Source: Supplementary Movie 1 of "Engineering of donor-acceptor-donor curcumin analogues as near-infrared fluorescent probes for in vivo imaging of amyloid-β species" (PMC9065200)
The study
The authors make nine near-infrared dyes designed to be weakly fluorescent in water and brighter when bound to amyloid-β (Aβ), and test them in solution, on brain slices and in living APP/PS1 transgenic mice, a model of Alzheimer's disease, alongside wild-type mice.

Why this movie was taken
To follow one dye, probe 9, in the brain of a living animal. An anaesthetised 14-month-old APP/PS1 mouse with a surgically thinned skull received one intravenous bolus of probe 9 (1.0 mg/kg) at time 0, during acquisition. Single greyscale panel: probe 9 fluorescence (excitation 615 nm), upright epifluorescence microscope, 4× water-immersion objective, one frame every 5 s for about 20 min. The printed clock (read as h:min:s) runs from 00:00:10 in the first usable frame to 00:20:01 in the last. There is no scale bar; the methods give a "512×512 μm matrix", whose meaning is unclear. A separate movie shows a wild-type mouse.

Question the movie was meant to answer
Where does probe 9 fluorescence appear in the brain after injection, and how does its distribution and brightness change over 20 min?

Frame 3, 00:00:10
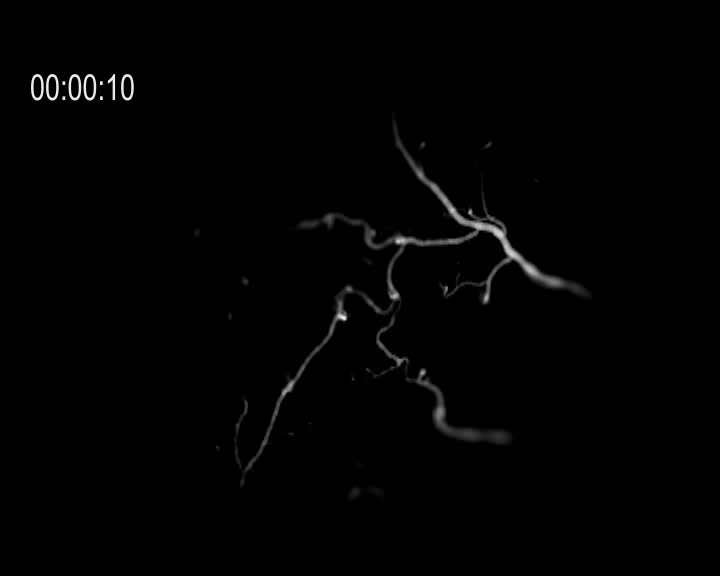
Through the thinned skull we are looking at the surface of an old APP/PS1 mouse's cortex. Pial arteries branch across the surface and send penetrating arterioles down to capillaries, and venules return the blood to surface veins. The endothelium's tight junctions form the blood-brain barrier, which a small lipophilic dye may cross. At 14 months this strain typically carries abundant Aβ plaques in the cortex and often Aβ in arterial walls (cerebral amyloid angiopathy). The experiment asks whether probe 9 leaves the blood, binds those deposits and stays there as free dye clears.

Ten seconds in, probe 9 is in the first vessels the bolus reaches, and the tissue between them is still dark. The filled vessels form a sparse, branching, winding tree with no neighbouring veins or capillary haze, so this is probably the arterial phase. Bright knobs at branch points and blunt ends are probably penetrating arterioles turning down into the cortex, seen end-on. The thin, tortuous links between wider trunks resemble pial collaterals. The signal most likely comes from dye in plasma, perhaps brightened by binding albumin. Dye already on wall amyloid can't be excluded, but no plaque pattern is evident; a few isolated faint spots could equally be vessel segments.

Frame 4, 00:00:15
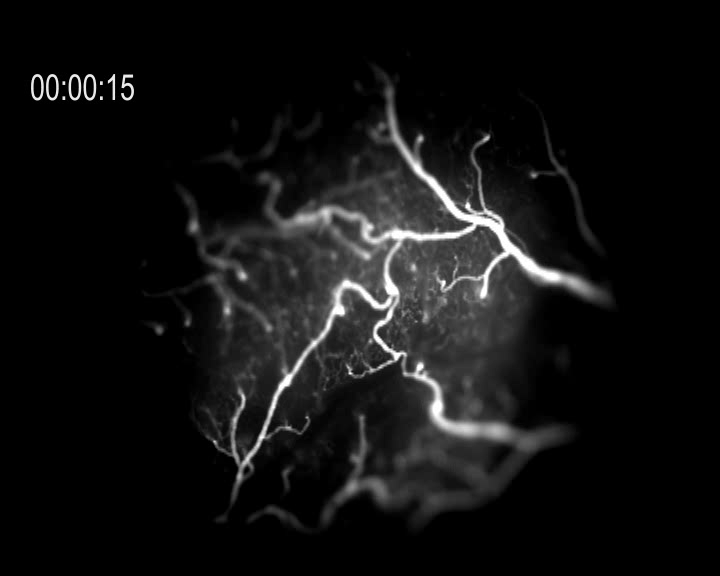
The bolus is moving from the pial arteries into the cortical microcirculation. Within five seconds the arterial tree has brightened strongly as more dye-rich plasma arrives, its fine side branches have filled to their tips, and a delicate mesh with a diffuse haze has appeared between them. That mesh is probably superficial capillaries, with deeper, unresolved ones supplying the haze. Dye already crossing the barrier could add to it, but so rapid a rise fits vascular filling better.

Several spots that looked isolated now sit on the ends or bends of filled branches, so they were vessel segments, probably penetrating arterioles, rather than plaques. The wide, blurred vessels now visible near the margins include one joining a filled arterial trunk, so at least some are probably out-of-focus arteries. The dark band beneath the central arterioles may be a surface vein not yet reached by dye, its blood shading the tissue below. No plaque labelling is distinguishable yet.

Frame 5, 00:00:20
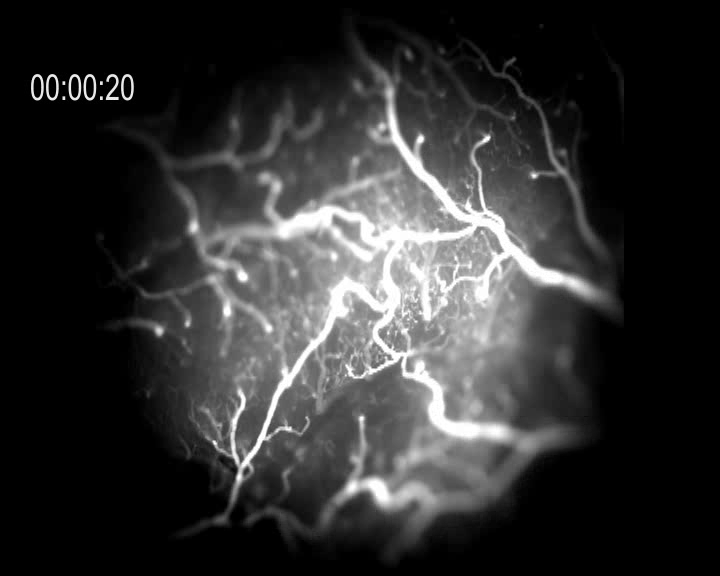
Dye has now passed through enough of the capillary bed to begin reaching the veins. The capillary mesh beside the central arterioles has sharpened and brightened, and the haze has risen across most of the cortex. Vessels that lagged behind the arteries are now filling: a short, straight, blunt-ended one among the central capillaries, probably a venule, and a fainter one running down to the dark band. Where that one meets the band, a faint streak follows the band's edge while its core stays dark. This fits a venule feeding dye into a vein, where laminar flow keeps it along the wall, and strengthens the earlier guess that the band is a vein.

Arterial supply is still rising too, with finer branches appearing toward the margins. The central arteries look thicker mainly because their signal is saturating, so this isn't evidence of dilation. The haze could include some dye crossing the barrier, but the bright spots still follow vessels, and no plaque labelling is distinguishable.

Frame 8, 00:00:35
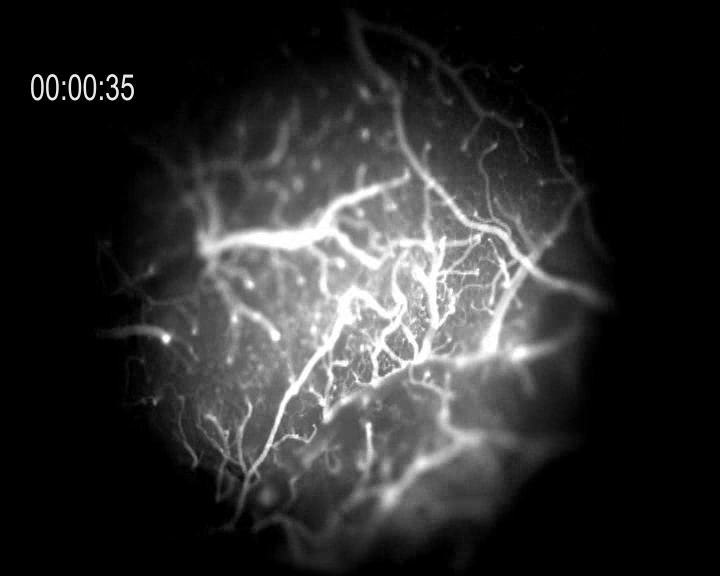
The bolus has passed its arterial peak and is draining into the veins. Pial arteries that dominated at 20 s fade as plasma with less dye follows, most clearly the winding artery beyond the dark band. They look thinner mainly because saturation has eased, so this isn't evidence of constriction. The long central artery clears more slowly, perhaps because flow there is sluggish; early binding to wall amyloid can't be excluded.

Meanwhile, the blunt-ended vessel and its neighbours have filled into converging venules that join at the band's edge, and a broad trunk toward the other side of the cortex has brightened into what is probably a vein. Dye now lines much of the band's near edge while its core stays dark, supporting laminar flow in a large vein still carrying mostly dye-free blood.

The central haze eases after an early peak, as expected for largely intravascular dye. Round spots now stand out between vessels; they are probably ascending venules seen end-on, though plaques remain possible.

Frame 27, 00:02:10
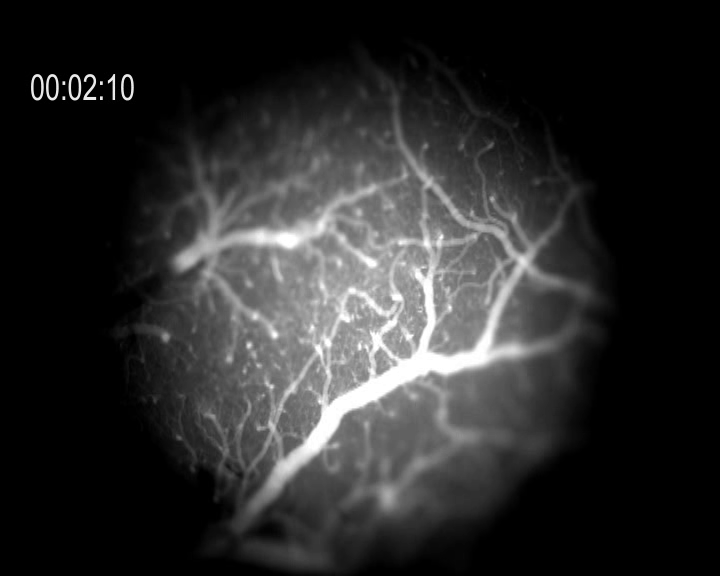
Venous drainage now dominates: the dark band has filled across its width and is confirmed as a large surface vein. Its tributaries and the segment above them filled first, and dye then advanced downstream, reaching the far margin only after about a minute. Arteries filled within seconds, so flow in this vein is probably sluggish, perhaps from anaesthesia, pressure on the vein or resistance downstream. Dye-free blood from other tributaries may also have diluted it. The venous trunk across the cortex has filled farther outward, with radiating tributaries, and is already dimming.

The long central artery has faded substantially, which favours slow washout over the early wall binding I left open, though faint residual binding remains possible.

A fine, more even tissue glow persists while the arteries dim. Recirculating dye in capillaries probably accounts for much of it, but some may have crossed the barrier. Small puncta stand out more clearly between vessels; these may be plaques beginning to label, but vessels seen end-on are equally plausible.

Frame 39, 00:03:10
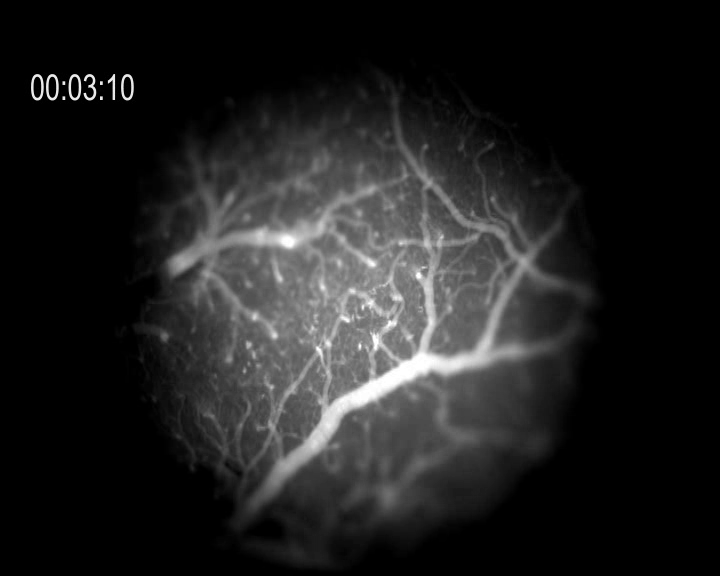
Probe 9 is clearing from plasma while a few small sites in the cortex stop following it. Over this minute the arteries, the tributaries, the unsaturated ends of the large vein and the tissue glow each lose roughly a fifth to a quarter of their brightness; the vein's middle is still close to saturation. Because the glow falls about as steeply as the vessels, most of it is probably capillary plasma and out-of-focus vessel light, and no build-up of dye in the tissue is evident.

Against this decline, a cluster of puncta and short streaks emerges in and beside the loop of tortuous central arterioles. Several hold nearly constant brightness in fixed positions, so they stand out mainly because everything around them dims. Vessels seen end-on should fade with the plasma, so this is the first good evidence of local retention. Aβ in arteriolar walls or small plaques could hold the dye; dye trapped in stalled capillaries, perivascular uptake or aggregated dye could look the same. A branched streak beside a venule also brightens at about this time in the wild-type movie, so Aβ is not required. The bright knob on the venous trunk was there earlier and is probably a venule joining it.

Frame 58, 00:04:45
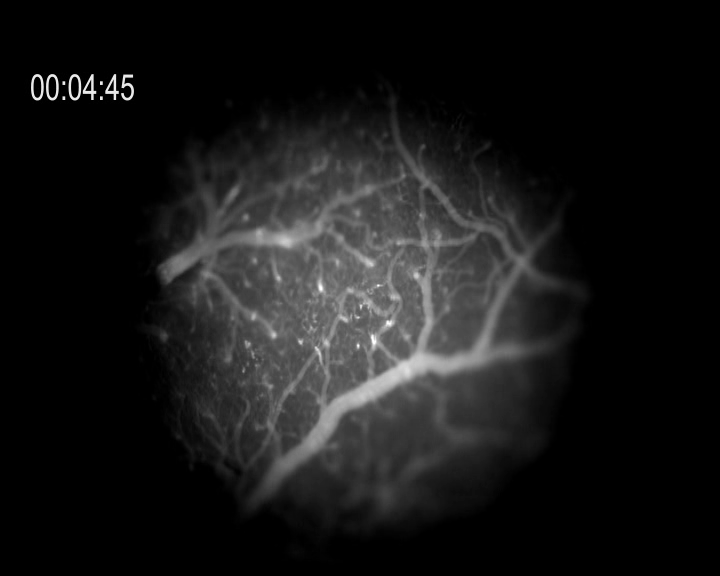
Probe 9 continues to wash out of the blood while some small sites in the cortex gain it, so retention is separating from circulation. The large vein, its tributaries, the arteries and the tissue haze all lose about a quarter of their brightness over these 95 seconds. Their parallel fall is what one well-mixed, recirculating plasma pool would give, and the haze shows no sign of dye accumulating in tissue.

The knob on the venous trunk fades with the trunk, supporting a venule junction rather than bound dye. By contrast, a short vessel beside the arteriolar loop brightens by about a quarter, mostly in the last half-minute, and a punctum farther out and a streak along the loop also brighten. Several other spots only hold or fade, and for those the falling background supplies most of the contrast.

The alignment with arterioles could reflect Aβ in or around vessel walls, with the scattered groups possibly small plaques. A jump in brightness within half a minute, however, suits dye or dye-laden cells lodging in a microvessel at least as well as gradual binding. A slight focus shift may sharpen some spots.

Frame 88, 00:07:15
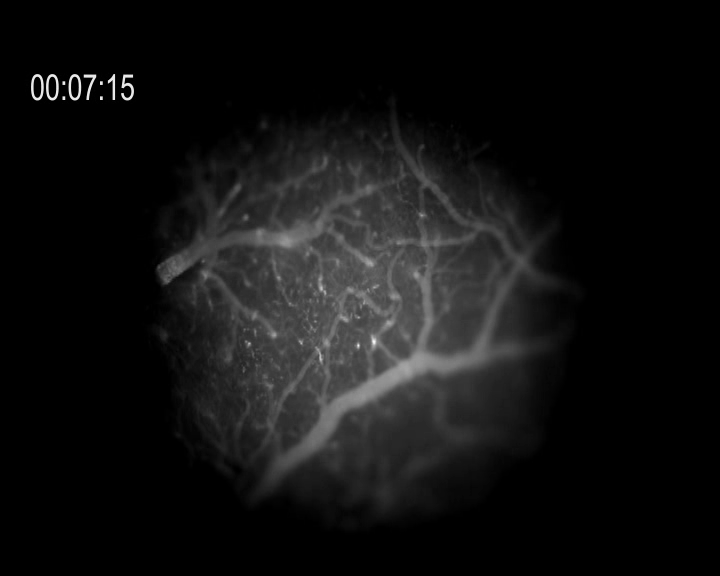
Probe 9 is now leaving the plasma more slowly and evenly, and its retention in the cortex proves uneven. The large vein, its tributaries, the arteries and the tissue haze each lose about another quarter over two and a half minutes, a loss that took little more than a minute and a half before. This fits mixed, recirculating dye being cleared by the body, though photobleaching may contribute. The haze still falls in step with the vessels, so tissue uptake is not evident.

The short vessel beside the arteriolar loop peaks at about five minutes and then loses over two-fifths of its brightness, and the knob on the loop's lower bend loses over a third. Both fall faster than the plasma, so they are releasing or losing extra dye rather than simply showing plasma in vessels seen end-on. A spot just below the bend barely dims, and a separate cluster farther out keeps its positions.

The persistent grains could be Aβ in vessel walls or small plaques, but a rise and fall within a few minutes points to reversible binding, bleaching or escape of lodged dye. New graininess at the venous trunk's outer end could be wall-associated dye, blood that has stopped moving, or a focus change.

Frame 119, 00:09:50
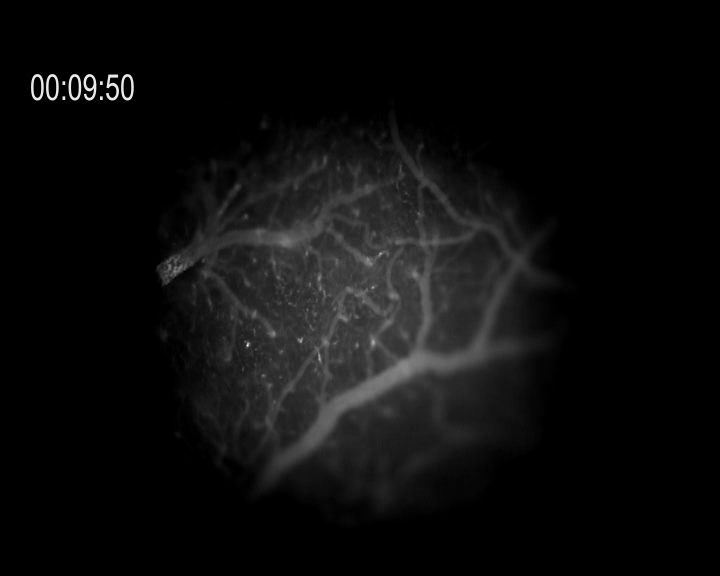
Probe 9 retention is being redistributed among small sites rather than holding in one fixed set, while plasma dye keeps clearing. The large vein, arteries and tissue haze dim gently together, and the knob on the loop's lower bend fades with them, as expected for a vessel end carrying plasma.

Several puncta beside the loop also fade. Meanwhile, a new streak appears at the tip of a short branch off the venous trunk facing the loop and persists, and one grain in the outer cluster brightens as its neighbours dim. A falling background alone cannot explain these local gains. Slow delivery to Aβ at some sites and release from others is possible, but so are a slight focus drift and dye caught in stalled capillaries.

The trunk's outer end turns coarsely speckled while the trunk dims. The speckles keep almost the same pattern for half a minute or more, so they are not being carried by flowing blood. Stationary blood with packed or clumped cells would look like this; dye fixed on the vessel wall is the alternative. Retention tracks vessels more clearly than it marks parenchymal plaques.

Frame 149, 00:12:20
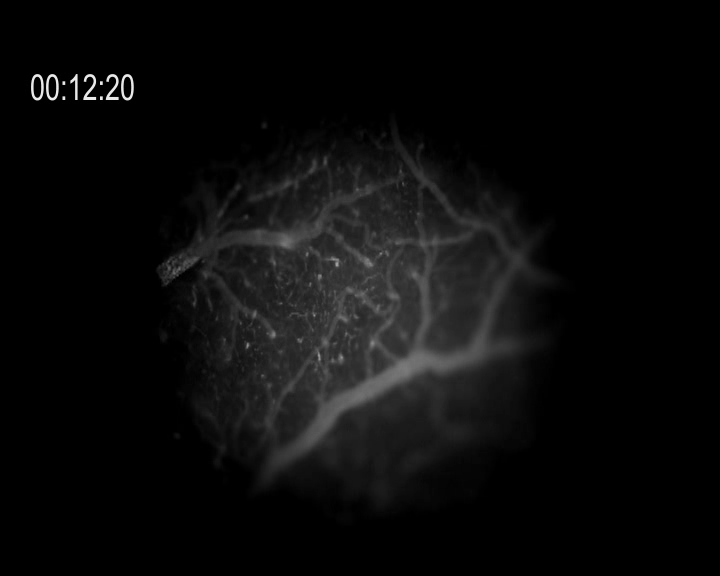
Blood flow in the large vein appears to falter. From about 10:00 the stretch between the tributary junction and the downstream bend brightens by 10-15%, with an abrupt edge at the bend, while the stretch beyond dims by about a quarter. A bright plug gathers at that edge, then at about 11:45-11:55 the brightness spills downstream and the vein returns to an even glow, slightly dimmer than before. Arteries and haze show no matching rise, so this is local: outflow probably slowed or stopped, then resumed. Plasma separating from settling red cells could make pooled blood brighter; dye-rich clumps are the alternative.

Retention in microvessels is still turning over. Beside the arteriolar loop, fine, branching segments appear within the first half-minute and linger, more like capillaries than compact plaques. A hooked streak nearer the venous trunk appears in the last half-minute. Other sites lose signal: the outer cluster's brightest grain fades, a nearby vessel tip flares and subsides within about a minute, and the streak at the venous branch tip fades.

Such switching seems fast for stable Aβ binding. Capillaries that stall and reopen look at least as likely; stalls are more frequent in APP/PS1 than in wild-type cortex [PMC7303150]. Parenchymal plaques still aren't clearly labelled.

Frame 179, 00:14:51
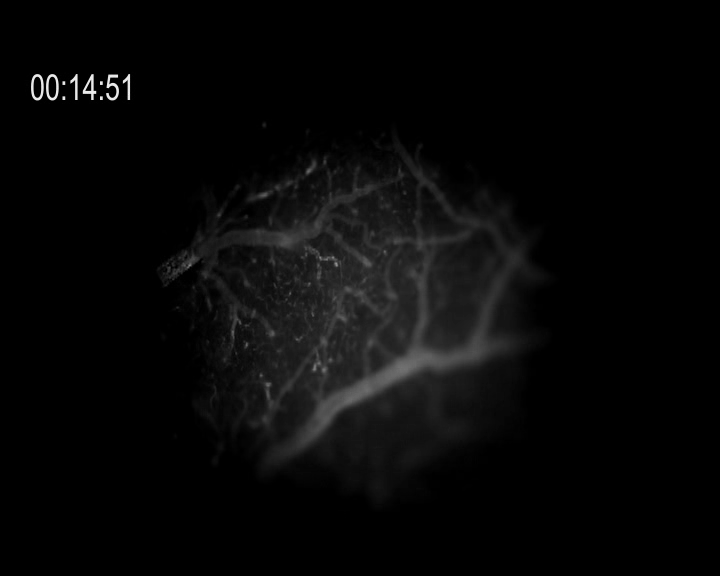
Probe 9 is building up along whole stretches of microvessel while plasma dye keeps clearing: arteries, tributaries and tissue haze each lose roughly a third of their displayed brightness. The hooked streak near the venous trunk stays put, and over about two minutes a beaded line joins it to the trunk side and a branch extends away, outlining a continuous branching vessel. Later, a forked vessel beside a venous tributary and a short segment nearer the large vein brighten in turn, and a vessel running alongside the trunk develops bright, patchy bands. The winding segments by the arteriolar loop are largely gone within about 75 seconds.

The large vein falls by only about 15%. From about 13:45 its middle brightens slightly and its downstream stretch darkens, a weaker version of the earlier hold-up, so outflow is probably slowing again.

In microvessels, thin lumens now outshine the much wider vein, so dye is probably concentrated there: on wall amyloid or endothelium, or in aggregates or dye-laden cells lodged in slow vessels. Plasma trapped free of red cells could add to it, and gaps between stopped cells would look beaded. Rapid loss elsewhere suits lodged, movable material better than amyloid. Focus drift may contribute. Parenchymal plaques remain unconfirmed.

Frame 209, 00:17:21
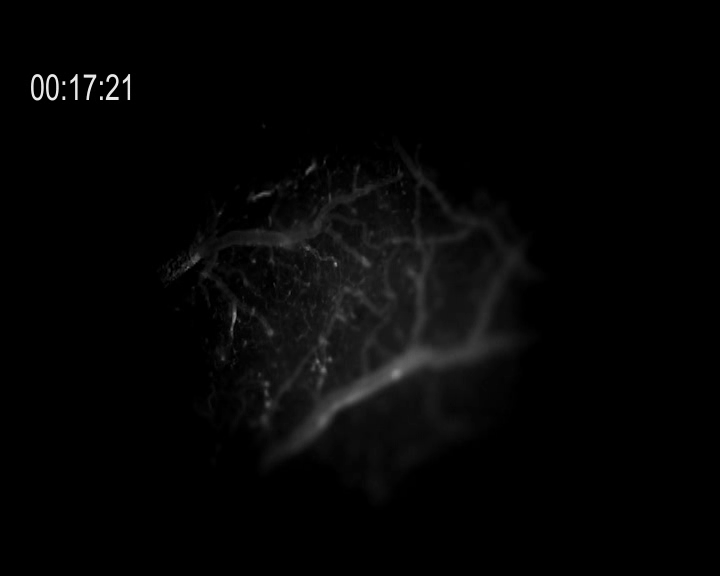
The large vein clears its second hold-up and then enters a third. At about 15:05 its downstream stretch brightens in a single step, as if outflow resumed. From about 17:00 that stretch has darkened again, a bright spot sits at the downstream bend, and another forms mid-vein and creeps toward the tributary junction, more than one vein width in 15 seconds. That is opposite to the direction in which dye first filled the vein, so blood there is probably drifting backward while outflow is blocked. The tributaries and tissue haze keep dimming, so this is not a general rise in plasma dye. Plasma pockets separated from red cells, dye-rich clumps or labelled cells could make the spots.

Some microvessels that had accumulated dye now empty. The branch from the hooked vessel disappears within one to two minutes, and its beaded line later fades to a few grains. Around the same time, the patch where that line meets the venous trunk brightens and then subsides, hinting at drainage of lodged material, though no transfer is visible.

The forked vessel stays labelled and one limb roughly doubles in brightness, while the segment near the large vein becomes a row of beads. Wall amyloid could hold this dye, but retention remains vascular and changeable, without clear parenchymal plaques.

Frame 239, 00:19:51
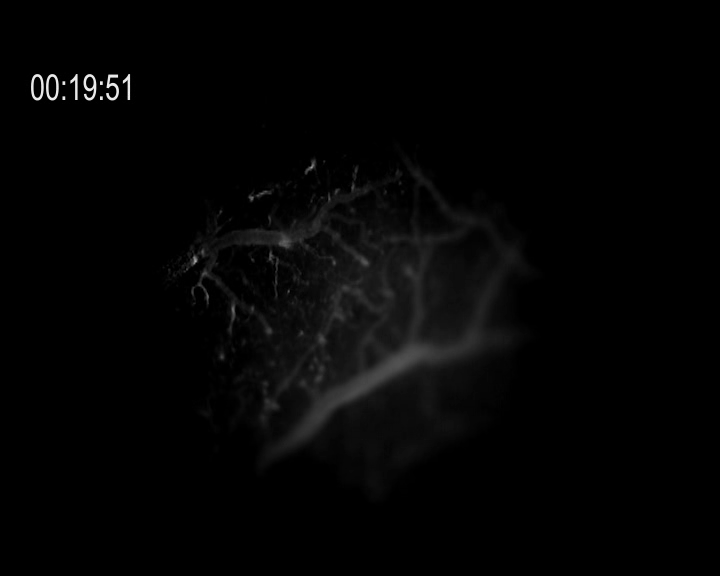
Blood in the large vein drifts backward and then is flushed. The spot near the tributary junction moves past it by about 17:40, and the bright patch at the bend follows more slowly, several vein widths over a minute or more, again against the direction of first filling. At 18:50-18:55 the patch reverses, the downstream stretch brightens in one or two steps, and the vein returns to an even, slowly dimming glow. Moving material argues against patchy wall binding and fits near-stagnant blood released when outflow resumes.

Meanwhile, microvessels keep exchanging signal. A forked, hooked vessel beside the venous trunk's outer end and a thin, straight one meeting the trunk's middle brighten over the last minute or so, and a patch reappears on the trunk near that junction, where the knob stood early on. In the trunk's speckled outer segment most grains fade, but one spot near the flowing trunk doubles in brightness. The beaded row near the large vein fades, and the streak at the venous branch tip is nearly gone.

Lodging and release in slow vessels probably explain this better than stable Aβ binding, though wall amyloid may hold longer-lasting segments, such as the dimming forked vessel beside the venous tributary. Parenchymal plaques remain unconfirmed.

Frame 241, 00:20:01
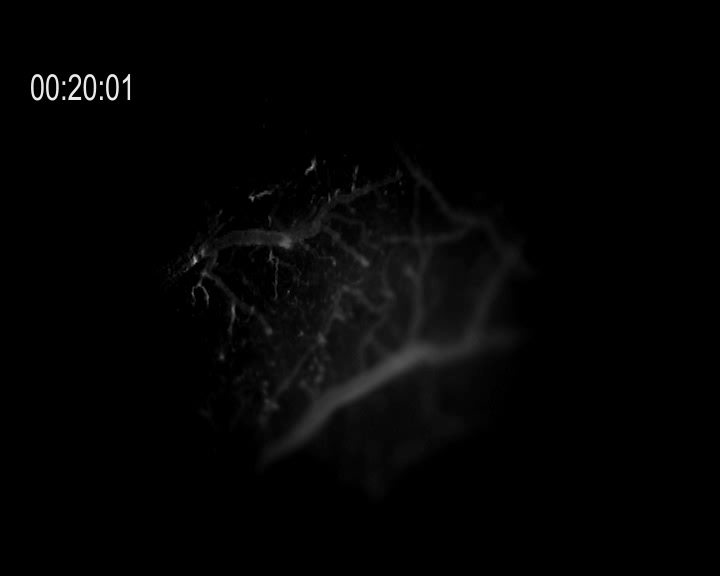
The cortex ends the recording with little visible change over these ten seconds: residual probe 9 still fills the large vein, its tributaries and the venous trunk at a low level, evenly in the vein. Plasma clearance is now too slow to register over this interval. The patch on the trunk near the thin, straight vessel persists, so it was more than a momentary flicker, and the forked, hooked vessel stays labelled with only slight changes along its limbs. Lodging or binding can therefore last at least this long, but so brief a hold cannot distinguish wall amyloid from trapped dye or aggregates.

Over 20 minutes, this movie shows rapid vascular filling, slow washout, repeated hold-ups in the large vein, and changeable retention mainly along microvessels. It doesn't establish that probe 9 crossed the barrier or bound parenchymal plaques, and the wild-type movie, where dye clears faster, also shows a branched microvessel streak that brightens and fades. Co-staining this cortex for Aβ and endothelium would test what the retained dye marks.

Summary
Pial arteries feed cortical capillaries, which drain through venules into surface veins; the blood-brain barrier separates this plasma from tissue that, at this age, usually contains Aβ. Probe 9 filled arteries by 10 s, capillaries by 15-20 s and converging venules by 35 s. The large vein first carried dye along one edge, then filled across its width from about 0:55 and to its far margin by about 1:30. Arteries were fading by 35 s. From about 2:10 vessels and tissue haze dimmed in near-parallel for the next ten minutes or more, rapidly at first and later slowly, as expected for one mixed plasma pool being cleared, perhaps with some bleaching.

From about 3:10, puncta and streaks outlasted the falling plasma beside the arteriolar loop; some rose and fell within minutes (about 4:20-7:15). After about 9:50, branched microvessels brightened and faded, increasingly nearer the venous trunk. Sharpness also shifted from the large vein toward that trunk, so focus drift probably explains part of this turnover. The trunk's outer end became filled with stationary speckle. In the large vein, dye was held back three times (about 10:00-11:55, 13:45-15:05 and 17:00-18:55), each ending with a sudden downstream flush. Wall amyloid, trapped plasma, and lodged aggregates or cells all remain possible sources of the retained signal.

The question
The movie answers this partly. Probe 9 appears first in arteries (0:10), then capillaries and veins (0:35), and its overall brightness falls from within the first few minutes to 20:01. Local signal outlasts the bolus as puncta near arterioles (7:15) and as segments of microvessel (14:51, 20:01). This shows where and when fluorescence appears, but not what it marks. The haze falls with the arteries, so most of it is probably capillary plasma and out-of-focus vessel light; a small amount of dye across the barrier could be hidden in it. No plaque pattern is clear, so neither barrier crossing nor Aβ binding is established. In the wild-type movie dye clears faster and the screen is nearly black by about 15 min, yet a branched microvessel streak there also brightens and fades (about 2:40-6:00). Slower washout may thus reflect Aβ, dose or blood flow, and streaks alone are not specific to Aβ. One animal per group, an uncalibrated display and a bright margin in the wild-type movie limit the comparison; Aβ co-staining is needed.

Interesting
1. Some microvessels gain and lose signal within one to a few minutes, while plasma dye only falls (4:20-20:01). Dye-laden cells or aggregates may lodge in stalled capillaries and then release; stalls are more frequent in APP/PS1 than wild-type cortex and mostly contain leukocytes [PMC7303150]. I am moderately confident of the switching, given focus drift, and unsure of the cause. Two-photon stacks with labelled dextran, leukocytes and platelets would test it.

2. The large vein fills edge-first and slowly, then repeatedly holds dye back. In the third episode bright spots creep backward, against the first filling direction, by several vein widths within about a minute before being flushed. I am fairly confident that outflow falters; pressure on the vein, anaesthesia, clotting or amyloid-related vascular disease are guesses for why. Line-scan velocimetry in wild-type and APP/PS1 mice, with a non-binding dye, would separate these and show whether slow flow, rather than binding, delays washout.

3. The trunk's outer end holds a frozen speckle that becomes coarse after about 7:15, as if blood had stopped there; dye on the wall is the alternative. Illuminated dye might itself injure vessels: curcumin under blue light closed small vessels in a chick membrane [PMC6429090], though probe 9 at 615 nm is untested. Repeating the injection with brief, sparse exposures, and labelling platelets and fibrin, would test it.

